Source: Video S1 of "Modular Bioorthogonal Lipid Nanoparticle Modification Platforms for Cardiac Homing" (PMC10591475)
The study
The authors coat lipid nanoparticles (LNPs) with a two-part membrane-binding protein and test how they interact with cultured cells and larval zebrafish. One part is a surfactant-conjugated supercharged GFP that anchors in the lipid membrane; the other carries mCherry and CshA, a bacterial fibronectin-binding protein. The parts are joined by SpyCatcher/SpyTag coupling.

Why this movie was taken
It is part of the tests under flow. Mouse C2C12 myoblasts (250,000 cells), adhered in a flow channel, are filmed live by wide-field microscopy while LNPs carrying both parts (1:2-LNPs), diluted in 25 mL medium, flow over them for 15 min at 2 dyn shear stress. Green: GFP, the anchor part. Red: mCherry, the CshA part. Blue: Hoechst 33342 (nuclei). Single merged view, apparently with a transmitted-light image overlaid. Frame interval and scale bar length are not stated.

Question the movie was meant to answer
Do the coated LNPs interact with the cells under flow, and where do the green and red signals appear over time?

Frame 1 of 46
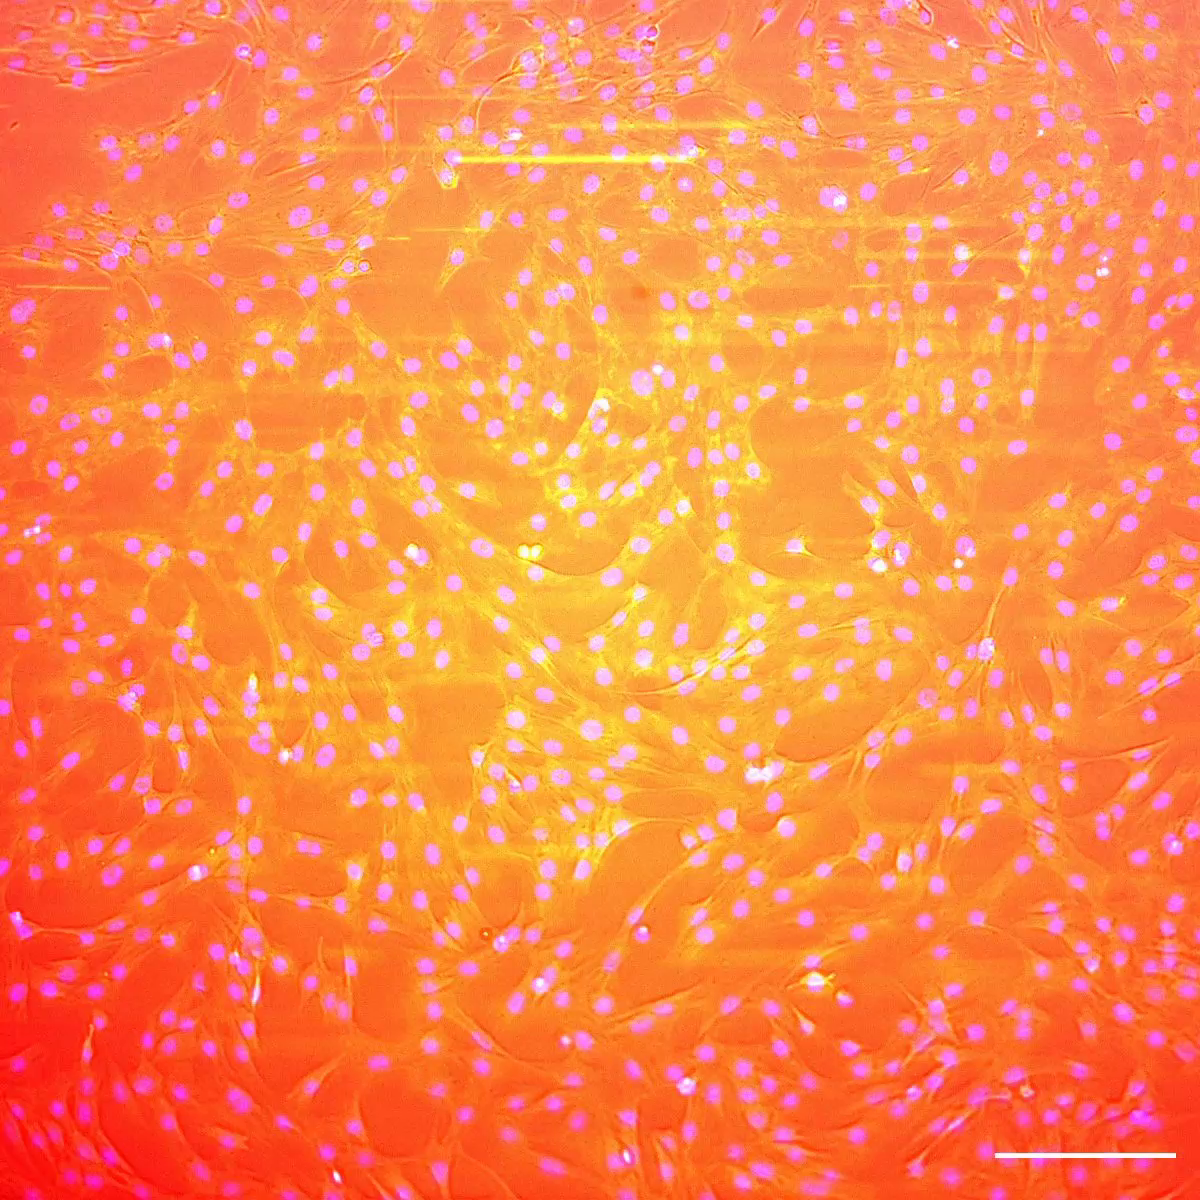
The system is a living sheet of C2C12 myoblasts, mononucleated muscle precursors that anchor through integrins to matrix they partly make themselves, including fibronectin. Lipid nanoparticles are being carried over them. Supercharged GFP anchors the protein coat in each particle's lipid, while the mCherry-linked CshA can bind fibronectin, in other work by a two-step catch-clamp mechanism [PMC10952558]. The experiment asks whether such contacts form fast and firmly enough to hold particles against shear; the cationic GFP could also stick to anionic cell-surface glycans.

The myoblasts are well spread: slender, often bundled cells form a network around bare gaps, and the smooth, concave gap edges suggest cells under tension. Hoechst marks mostly single, oval nuclei, with no obvious multinucleated myotubes, and a few rounded, very bright cells are probably detaching or dying. Particles already appear to be in transit, since parallel GFP-bearing streaks cross cells and gaps alike, as expected of bright particles, probably clusters, moving during the exposure.

GFP signal is somewhat stronger over the cells than over the gaps, consistent with early binding, although autofluorescence could contribute. mCherry is at the display ceiling over the whole field, so it cannot show whether the streaks or the cells carry the CshA part. This frame alone cannot separate capture from passage, or binding from uptake.

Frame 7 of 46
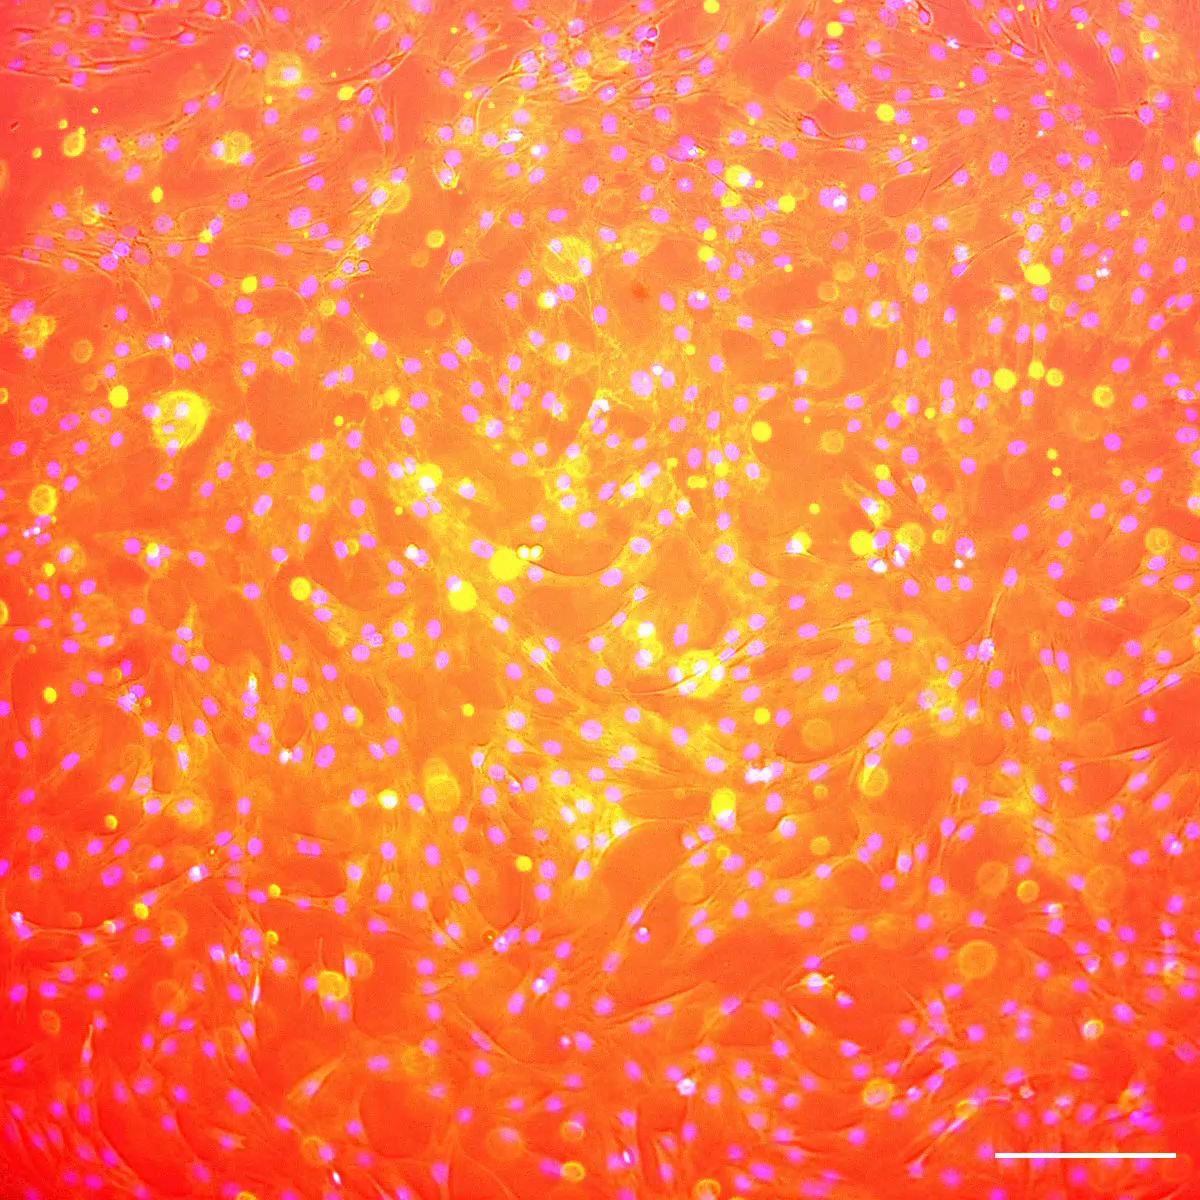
The flow over the myoblasts has probably slowed sharply or paused, so this is mainly a change in particle transport rather than sudden capture. Through frame 5, GFP-bearing bodies crossed as streaks; from frame 6 they appear as discs and rings. Most change position by frame 7 and lie over cells and bare gaps alike, so they are not yet firmly held. Their varied sharpness suggests suspension at different heights. Single LNPs are far too small to look like this, so these are probably clusters or lipid droplets, with defocus enlarging many.

GFP haze falls by frame 7 over cells and gaps together, so passing particles contributed much of the earlier diffuse signal. What the cells show above the neighbouring gaps does not fall with it; this excess is about a fifth larger than in frame 1, consistent with a small pool of particles building up on or in the cells beneath the moving haze. A bright pair near the centre has stayed put since frame 1, perhaps bound clusters or autofluorescent debris. The myoblast network and nuclei hold their places, showing that cell adhesion withstands the flow. Slower transport would lengthen contacts, helping CshA engage fibronectin.

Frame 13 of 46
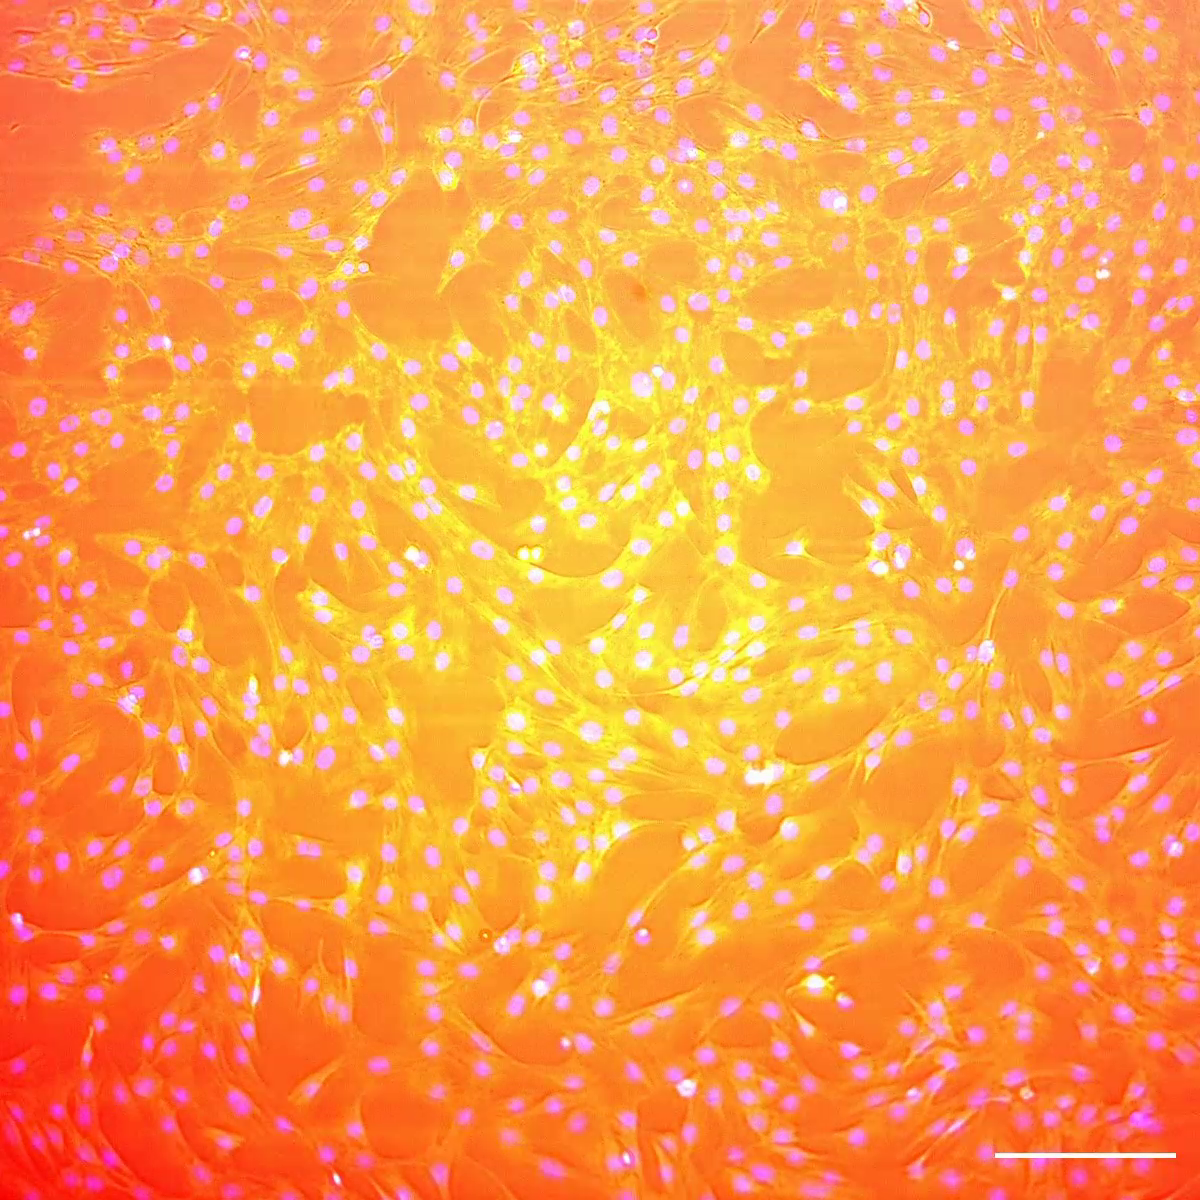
Flow has resumed, and the myoblasts appear to be accumulating particles slowly beneath a thickening haze. Every large, rounded GFP body is swept away by frame 8, so these clusters were not firmly held even after the slowdown. Streaks return in frames 9 and 10, then fade to faint bands, showing that particles are still in transit.

GFP rises between frames 8 and 13, but roughly seven-tenths of that rise also appears over the gaps, so suspended particles supply most of it. The rest is confined to cells: their bodies, thin processes and gap margins stand out a little more at each stage, and their excess over neighbouring gaps is now about 30% above frame 1. This strengthens the case for capture of many small particles, each below resolution, at cell surfaces or their matrix. CshA gripping fibronectin could do this, as could cationic GFP sticking to surface glycans. mCherry is still at the display ceiling everywhere and cannot decide between them, and uptake is not resolved. The bright central pair persists through the renewed flow, so it is firmly attached. The myoblasts keep their shapes and positions.

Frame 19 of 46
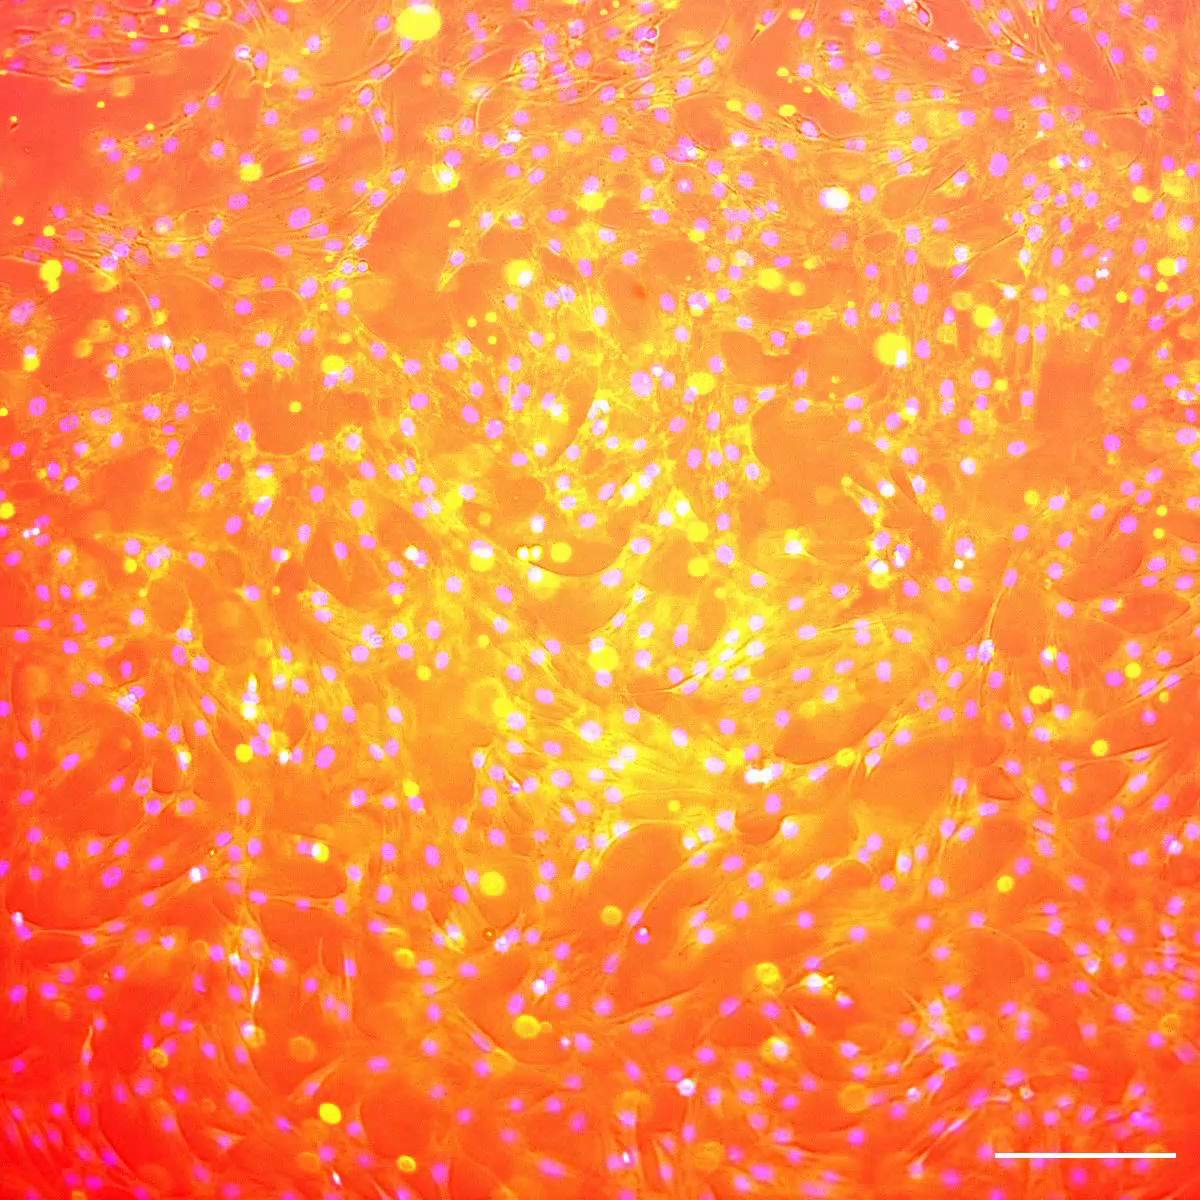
The particles over the myoblasts have probably met a second slowdown or pause in flow, which offers a natural test of what the cells have captured. From frames 13 to 17 GFP over the cells barely changes, yet its excess over the gaps still creeps up, so net capture is slow but not clearly finished. In frame 18 dense, short GFP-bearing streaks cross the field, and by frame 19 they give way to discs over cells and gaps alike, probably suspended clusters or lipid droplets. Their return with a slowdown suggests a repeating pump or reservoir cycle rather than a cell response.

The GFP haze falls at the same time by nearly equal amounts over cells and gaps, so suspended particles supplied part of the earlier brightness. The excess over cells is unchanged by that loss. With the gaps now about as bright as in frame 1, cell bodies and processes show over a third more GFP above them than they did then. This is good support for a retained, cell-associated pool gained since the start. mCherry, still saturated, cannot show whether CshA holds it, and uptake remains unresolved. The myoblasts and the bright central pair stay in place.

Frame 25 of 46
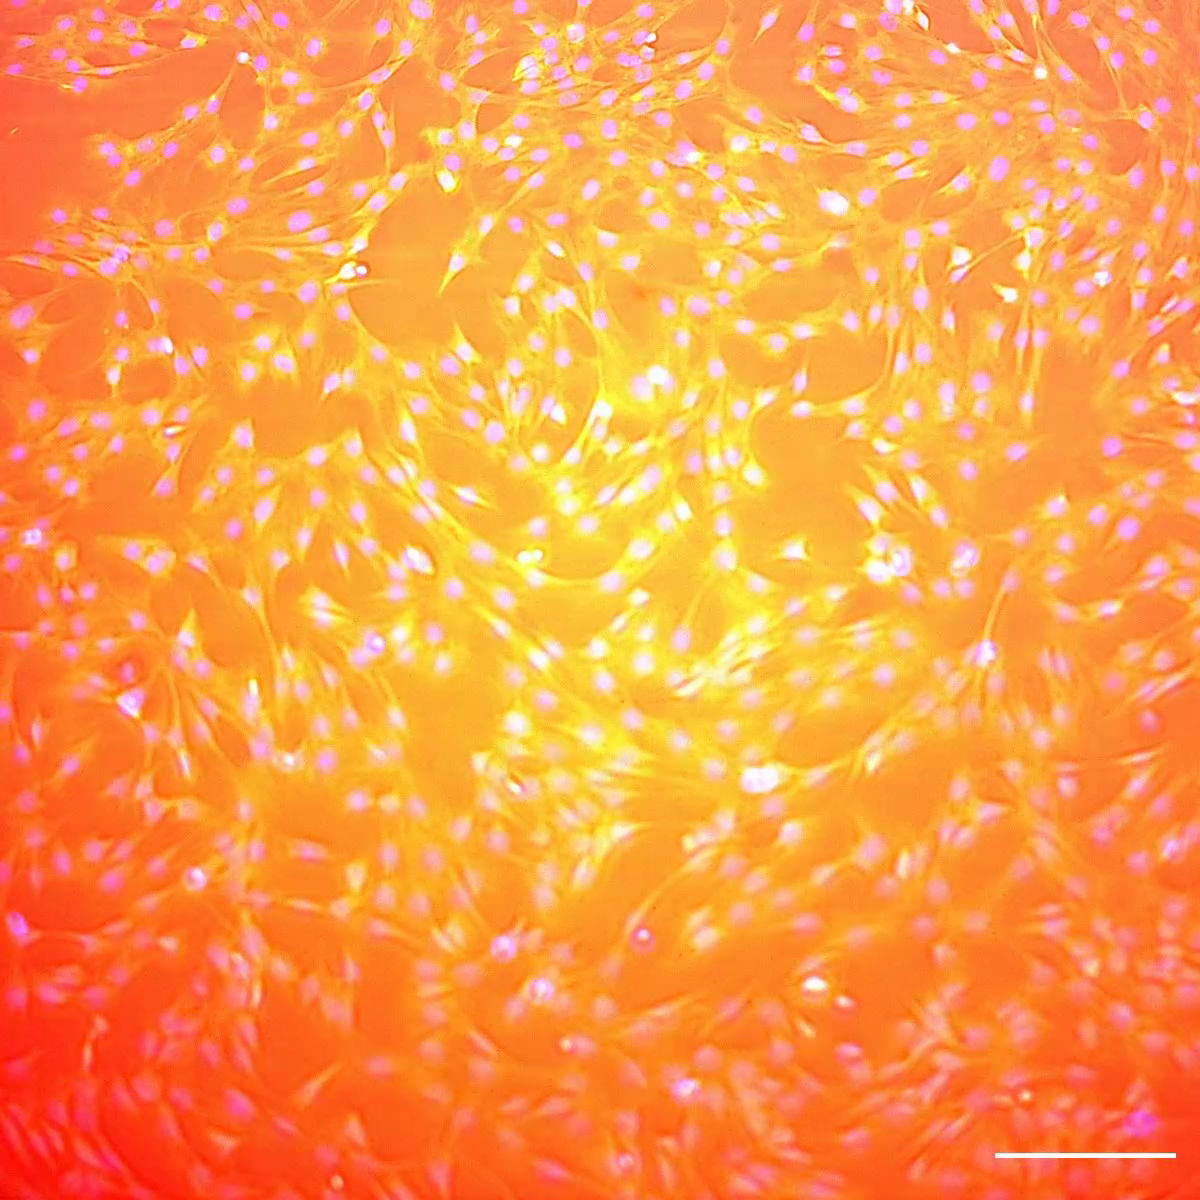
The myoblasts are now retracting: after holding their spread shape through frame 20, many narrow abruptly by frame 21 into spindles with tapered tips, and the textured, thin margins between them draw back, widening the gaps. Most nuclei stay near their earlier positions, so the cells are pulling in around remaining anchors rather than detaching as a sheet. Actomyosin contraction with partial loss of adhesion is the probable mechanism. The trigger could be stress from flow changes, light, medium conditions or the particles themselves, and this movie has no control to separate these. An unrecorded interval could also make it look more sudden than it was.

In frame 22 the nuclei shift slightly together and the lower half of the field loses focus in one step, so the channel or focus was disturbed; the softer, broader cells there are not a further cell response. Retraction also thickens cell bodies, so GFP over them can no longer be compared directly with earlier amounts. GFP haze rises again over gaps as over cells, indicating suspended particles. Large GFP bodies slow to discs again in frame 22 and are gone by frame 24, so they remain unbound. Coming so soon after the last pause, this weakens my idea of a regular pump cycle. The central pair still holds.

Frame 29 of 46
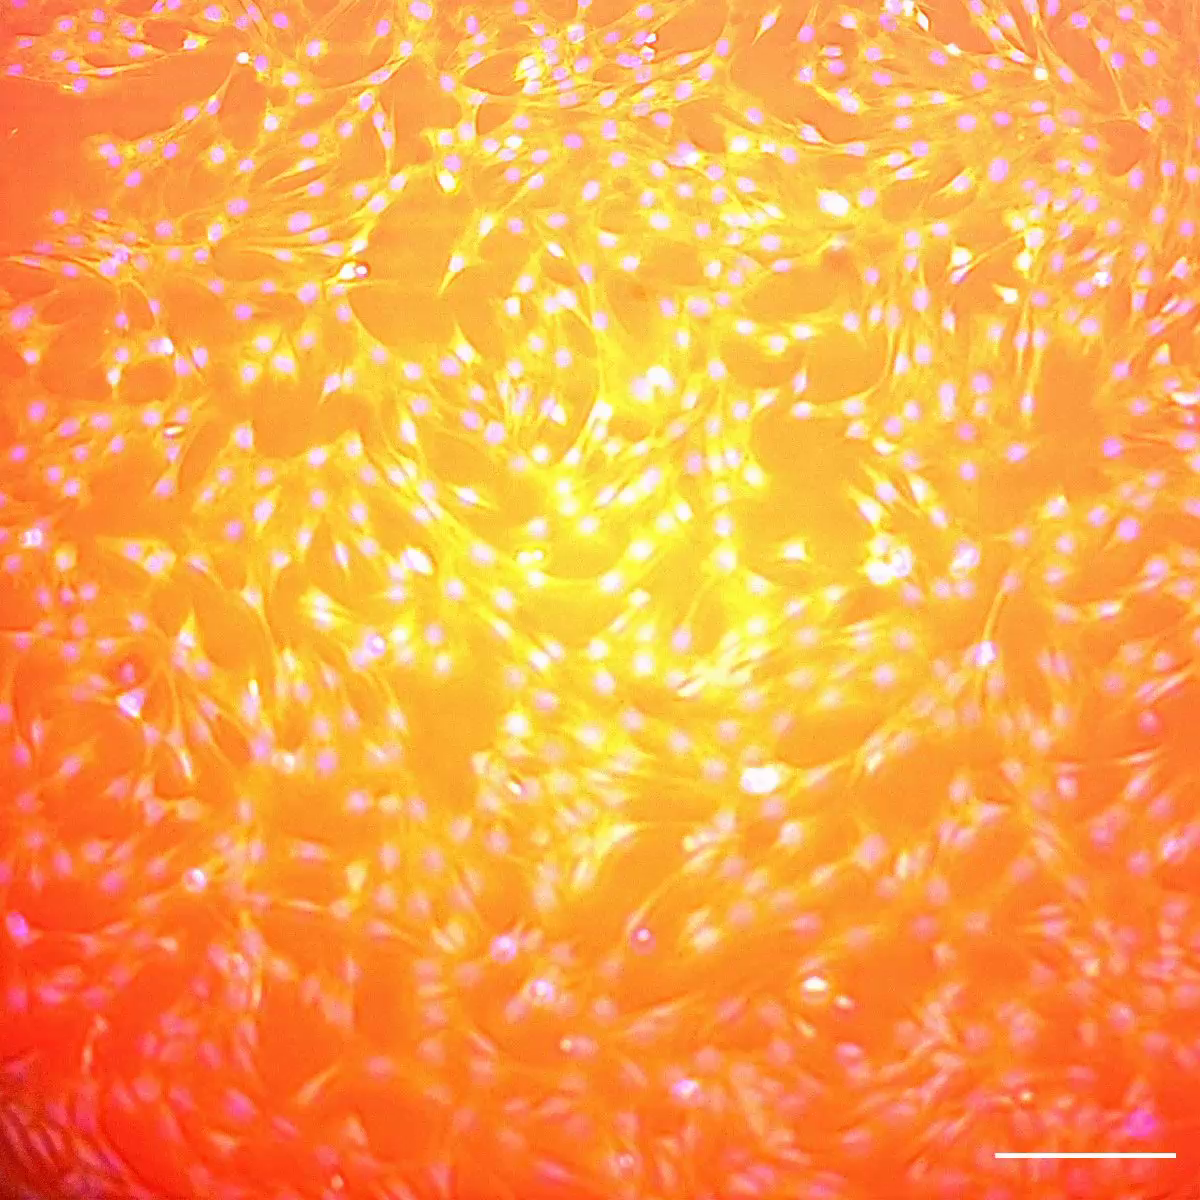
The myoblasts' retraction has stalled, while the medium over them is probably growing richer in suspended particles. Cell outlines, tapered processes and nuclear positions barely change from frame 25 to 29, so the remaining adhesions appear to balance contraction. GFP rises gradually over cell bodies and fine processes, but about three-quarters of that rise appears over the neighbouring gaps too. The small remainder on the cells could be continued capture, yet it is too slight to separate from haze and softened focus, and the brightest central cells are near the display ceiling. These frames therefore show more particles passing rather than clear new binding.

In frame 28 one long, even GFP track with rounded ends crosses cells and gaps, then vanishes. A single large cluster or lipid droplet probably travelled that path at steady speed during the exposure, so flow continues and this body was not captured.

mCherry has been at the display ceiling over the whole field, and in frame 29 it first drops below it at one corner, where GFP and the cells show no matching change. It therefore gives no information yet on where CshA sits, and uptake remains unresolved.

